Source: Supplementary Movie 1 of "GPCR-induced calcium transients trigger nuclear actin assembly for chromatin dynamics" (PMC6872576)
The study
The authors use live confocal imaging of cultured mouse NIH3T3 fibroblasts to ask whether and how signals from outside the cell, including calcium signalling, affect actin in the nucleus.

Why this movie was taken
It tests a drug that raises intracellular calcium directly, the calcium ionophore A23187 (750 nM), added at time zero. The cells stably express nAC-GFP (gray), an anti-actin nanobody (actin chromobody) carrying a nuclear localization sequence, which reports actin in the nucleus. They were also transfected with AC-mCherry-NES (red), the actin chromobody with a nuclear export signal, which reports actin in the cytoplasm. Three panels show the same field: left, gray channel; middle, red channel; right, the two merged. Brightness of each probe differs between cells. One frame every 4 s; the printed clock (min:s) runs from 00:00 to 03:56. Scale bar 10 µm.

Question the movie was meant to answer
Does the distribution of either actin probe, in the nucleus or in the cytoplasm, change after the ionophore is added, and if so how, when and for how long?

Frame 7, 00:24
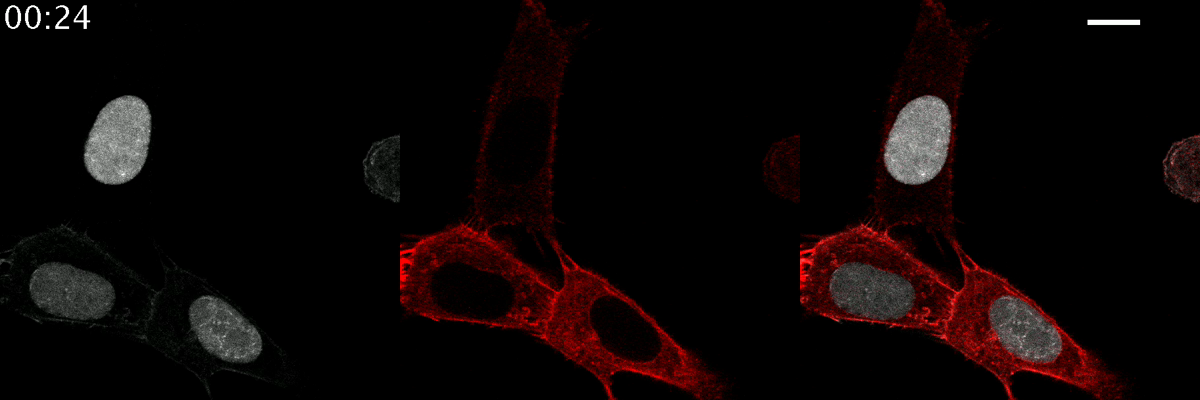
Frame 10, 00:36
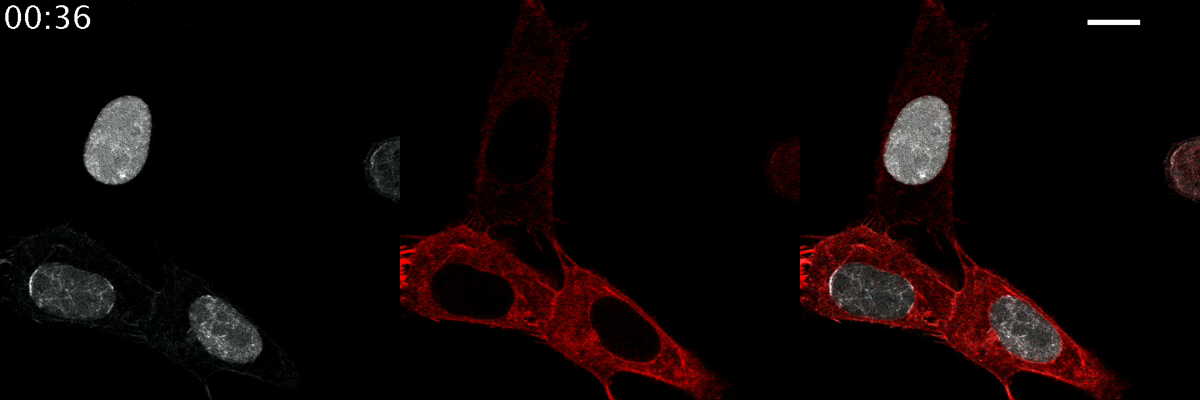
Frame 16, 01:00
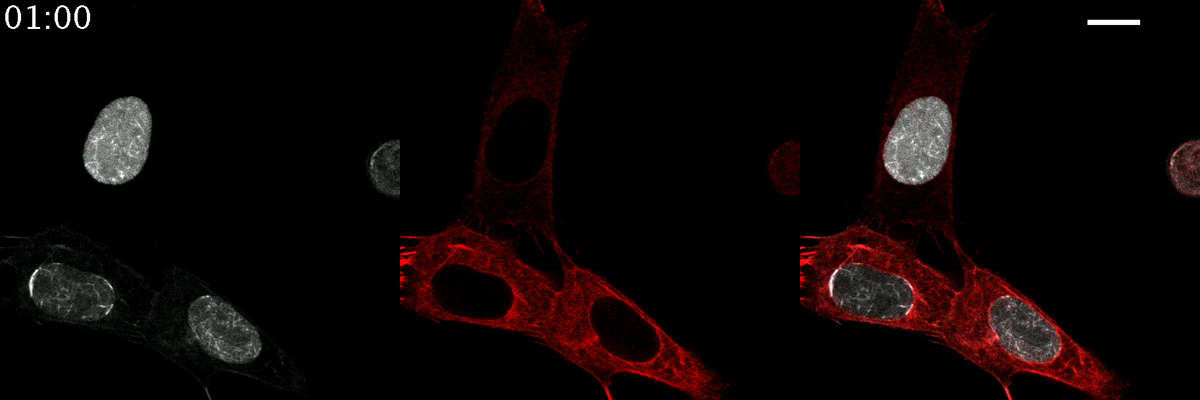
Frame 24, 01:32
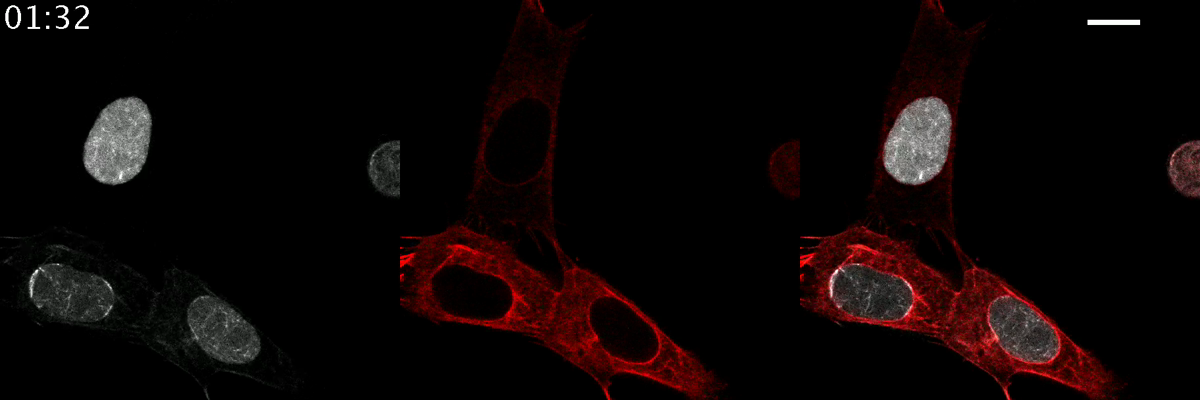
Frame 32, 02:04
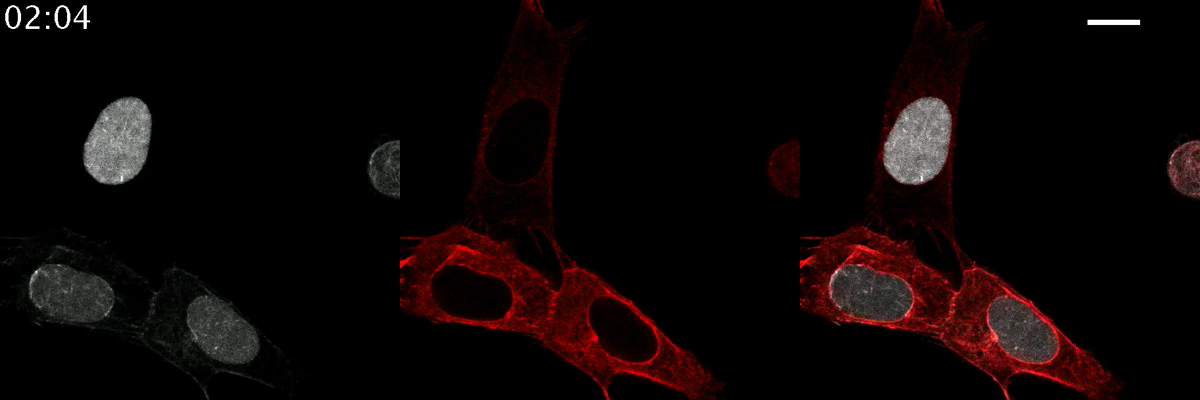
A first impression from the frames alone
The nuclear response is nested inside the cytoplasmic one: cytoplasm first in, last out. Frames: in the lower right cell AC-mCherry-NES begins to outline the nucleus at about 00:16 to 00:20, just before nuclear threads at 00:20 to 00:24. The upper cell's outline (from about 00:24) also comes before its strands (about 00:32). At the end the order flips: nuclear threads halve near 01:40, while the rings are still strong or building, and the rings halve near 02:32. Inference: one calcium transient read by two thresholds, higher for nuclear assembly, would give this first-in, last-out order without separate signals. Alternatives are faster severing or a smaller actin supply in the nucleus, or earlier calcium decay there. The background treats the pools only as two probes and does not predict nested windows.

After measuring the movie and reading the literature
Nuclear actin clears before the perinuclear ring
In 3 of 3 fibroblasts of this movie, a calcium ionophore makes actin build up inside and around the nucleus at nearly the same moment, but the threads inside halve about 55-60 s before the ring outside; the cause is untested.

What cannot be tested here comes first: no movie records calcium with both actin pools, the fluorophores were not swapped, there is no dose series, and the knockout movie was spoiled by focus jumps. The proposed two-threshold mechanism is therefore untested.

Calcium ionophore makes fibroblasts assemble actin threads inside the nucleus and a ring just outside it. The first reader claimed that the nuclear episode is nested inside the cytoplasmic one. Half of that is solid in this movie.

The solid half is the end. In 3 of 3 cells nuclear texture halves at 103-109 s and the ring at 161-164 s, a gap of 55-61 s whose within-cell intervals exclude zero. It survives an outer-only band, normalisation to cytoplasm and a baseline-free measure, and is plain by eye.

The beginning is weak. The ring's 15% rise leads by 9, 0.9 and 2.5 s at 4 s per frame; by half-rise the nucleus leads in 2 of 3 cells, and a different ring measure reverses the upper cell. 'Nearly together' is the fair description.

Repetition is mixed. In Movie 8 all 3 cells with usable focus keep the ring longer by every measure, but six others were dropped for focus spikes. In Movie 12 it is 11 of 12 by return to baseline but only 6 to 9 of 12 by a baseline-free measure. That movie ends at 155 s, before the main movie's rings halve, and its focus shifts at addition, so it decides nothing. Red in both was recovered from a merged panel. With LPA, two scorable cells give an order that depends on the measure; I claim nothing there.

Why the offset? In the paper's one A23187 trace nuclear calcium falls later than cytoplasmic, so early nuclear calcium loss is a poor explanation. Fast-rising, slowly falling calcium read by two thresholds would give a small onset gap and a large offset gap. Faster nuclear disassembly or a limited nuclear actin supply would do as well, and the earlier nuclear half-rise fits those at least as well.

The paper shows both probes in movies and in single stills (Supplementary Fig. 2), but its time series in Figs 1 to 3 are nuclear or calcium only, and a reviewer noted that the cytoplasmic response was never quantified. The nearest paper, on CaAR, describes the outer ring's transient course. What is left as new is the paired order in ionophore-treated fibroblasts, not found in four searches.

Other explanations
1. Nuclear calcium falls earlier. Against: in the A23187 plot nuclear GCaMP6f falls later than cytoplasmic (about 90 vs 80 s at half, read by eye); overlapping in thapsigargin. One trace, other cells. 0.07.
2. Faster severing/depolymerisation in the nucleus or smaller nuclear actin supply. For: shared onset, earlier nuclear half-rise in 2 of 3 cells, earlier fall; in Wales et al. INF2 depolymerising activity sets reset speed. Against: severing alone does not readily explain a ring still rising while threads fall. Not excluded; 0.35, overlapping the best explanation.
3. Metric or probe mismatch (texture vs band intensity, GFP vs mCherry). Offset gap in the main movie survives four ring measures and the eye: 0.1 there; 0.5 for the small onset gap. In Movie 12 the measure does change the result. Fluorophore swap not available.
4. Focus or nuclear shape change: 0.05 for the main-movie offset (edge sharpness stable at onset, three cells agree); likely important in Movie 12.

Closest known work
Nearest: PMC5140269 Wales et al. 2016, CaAR (opened): perinuclear/ER actin rises within seconds, plateaus, reverts in under 5 min, needs INF2 and a calcium threshold; ER and cortex show no apparent delay. Left as new: timing of that ring against threads inside the same nucleus.
PMC6872576 (source, opened): same cells and drug; nuclear kinetics only.
PMC11549082 SUN2 2024 (opened): A23187 nuclear actin via SUN2/INF2; no paired timing in passages read.
PMC10171864 T cells 2023 (opened): two pools from one stimulus, Arp2/3-based, nuclear PRECEDES cytoplasmic. Cites Tsopoulidis 2019, not opened.
PMC12868199 ERM rim 2026 (opened): cytoplasmic-side rim, 1-5 min; no intranuclear timing in passages read.
PMC9616786, PMC11589041: abstracts only. Shao et al. 2015 not opened.

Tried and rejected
Checks used wrong boxes for nuclei and are discarded; a check failed on import; a check clipped two nuclei. In a check one Movie 12 cell was dropped for a mask jump, six Movie 8 cells for focus spikes, and all knockout cells for focus jumps. Movie 3: c5, c10, c11 no scorable ring, c9 marginal. Withdrawn after a check: my earlier statement that LPA leans to the reverse order. By return to baseline the ring goes first (86 vs 107 s; 118 vs 133 s; CIs at half-decay include zero), but baseline-free one cell ties (106 vs 106) and the other reverses (ring 97, nucleus 49). Also narrowed: Movie 12 as a replicate. Cytoplasm-first onset in all cells was not upheld.

